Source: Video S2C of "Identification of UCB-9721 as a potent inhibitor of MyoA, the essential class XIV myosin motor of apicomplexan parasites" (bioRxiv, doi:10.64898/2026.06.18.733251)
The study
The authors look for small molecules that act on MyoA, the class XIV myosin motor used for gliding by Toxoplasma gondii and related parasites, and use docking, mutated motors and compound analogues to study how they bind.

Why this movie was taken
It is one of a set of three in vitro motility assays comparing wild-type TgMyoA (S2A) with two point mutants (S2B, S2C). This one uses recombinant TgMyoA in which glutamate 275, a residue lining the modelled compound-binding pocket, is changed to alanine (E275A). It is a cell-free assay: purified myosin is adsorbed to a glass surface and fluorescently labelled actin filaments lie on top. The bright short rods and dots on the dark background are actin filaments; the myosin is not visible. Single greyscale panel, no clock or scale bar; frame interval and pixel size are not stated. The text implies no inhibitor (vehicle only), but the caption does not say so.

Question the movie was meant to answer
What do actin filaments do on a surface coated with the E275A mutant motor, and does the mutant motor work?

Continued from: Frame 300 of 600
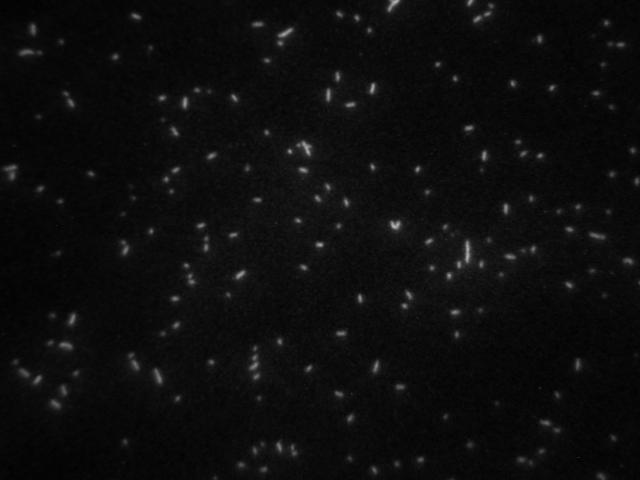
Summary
TgMyoA heads fixed to glass use ATP to pull actin filaments along their long axes. Many heads share the work, and each filament's polarity probably sets its direction. The E275A heads did this throughout the 150 frames of original recording. The longest filament advanced roughly half its length every 16 frames, ending about 3.5 lengths from its start. It buckled and recovered (frames 32–66), then followed its tip through a turn (115–150). Opposed filaments crossed and separated (48–132), and one mobile rod crossed a held one (66–98). About a quarter of filaments kept one site through the run, and some short rods swivelled.

Frame 151 is frame 1 again: the file shows the same 150 frames four times, so only the first run is evidence. The snagged filament stayed pinned near one end, swept between arch, S, hook and U, and settled into a U from about frame 82 to 150.

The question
E275A TgMyoA works as a motor, but a slow one. It carries most filaments smoothly, at a pace that does not decline during the run. Frames 1–18 already show axial movement in opposing directions among fixed filaments, which excludes flow or drift. The companion movies set the scale. Wild-type filaments (S2A) move nearly eight times as far per frame, matching the authors' stated averages of 4.6 and 0.6 μm/s; R249A filaments (S2B) stay on the surface without gliding. Staying on the surface is therefore not itself a sign of motor activity. Losing the glutamate side chain leaves force production and actin release possible but impairs speed, and probably the moving fraction: only about 3% of filaments held one site in the wild-type movie. In earlier work wild-type TgMyoA moved about 92% of filaments (PMC10185354).

The mutant can still be used to test compounds, against its own slower baseline. The movie does not show which step is slowed; slower detachment, a weaker stroke or drag from inactive heads could each do it. It says nothing about compound binding.

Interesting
1. A gliding filament can become stuck. The long filament above centre glides in until its front stops around frame 44; its rear keeps coming and bows it, the bow largely relaxes by about frame 66, and it stays to 150. I am sure of the arrest, unsure of the cause; inactive or rigor-like heads are a guess. Removing ATP-insensitive heads with actin and ATP before the assay, in wild type and E275A, would test this.

2. Moving filaments of all lengths glide at nearly the same pace, but near-dots are much more often fixed. Speed may be set by the head's cycle, while holding depends on one or two bad contacts. I am fairly sure of the pace, less sure of the reason; tracking speed and pauses against length at several motor densities would test it. Swivelling need not be motor-driven, because fixed rods swivel on R249A too.

3. The snagged filament beats about its pinned end, going from arch to U and back to an arch in nearly 60 frames before settling into a U. Heads probably push it against the pin, as in models of pinned filaments (PMC12056559); the R249A movie shows no comparable folding among fixed filaments of similar length. I am sure of the pinned end and fairly sure that motors drive it. The same filament with ATP removed would test it.

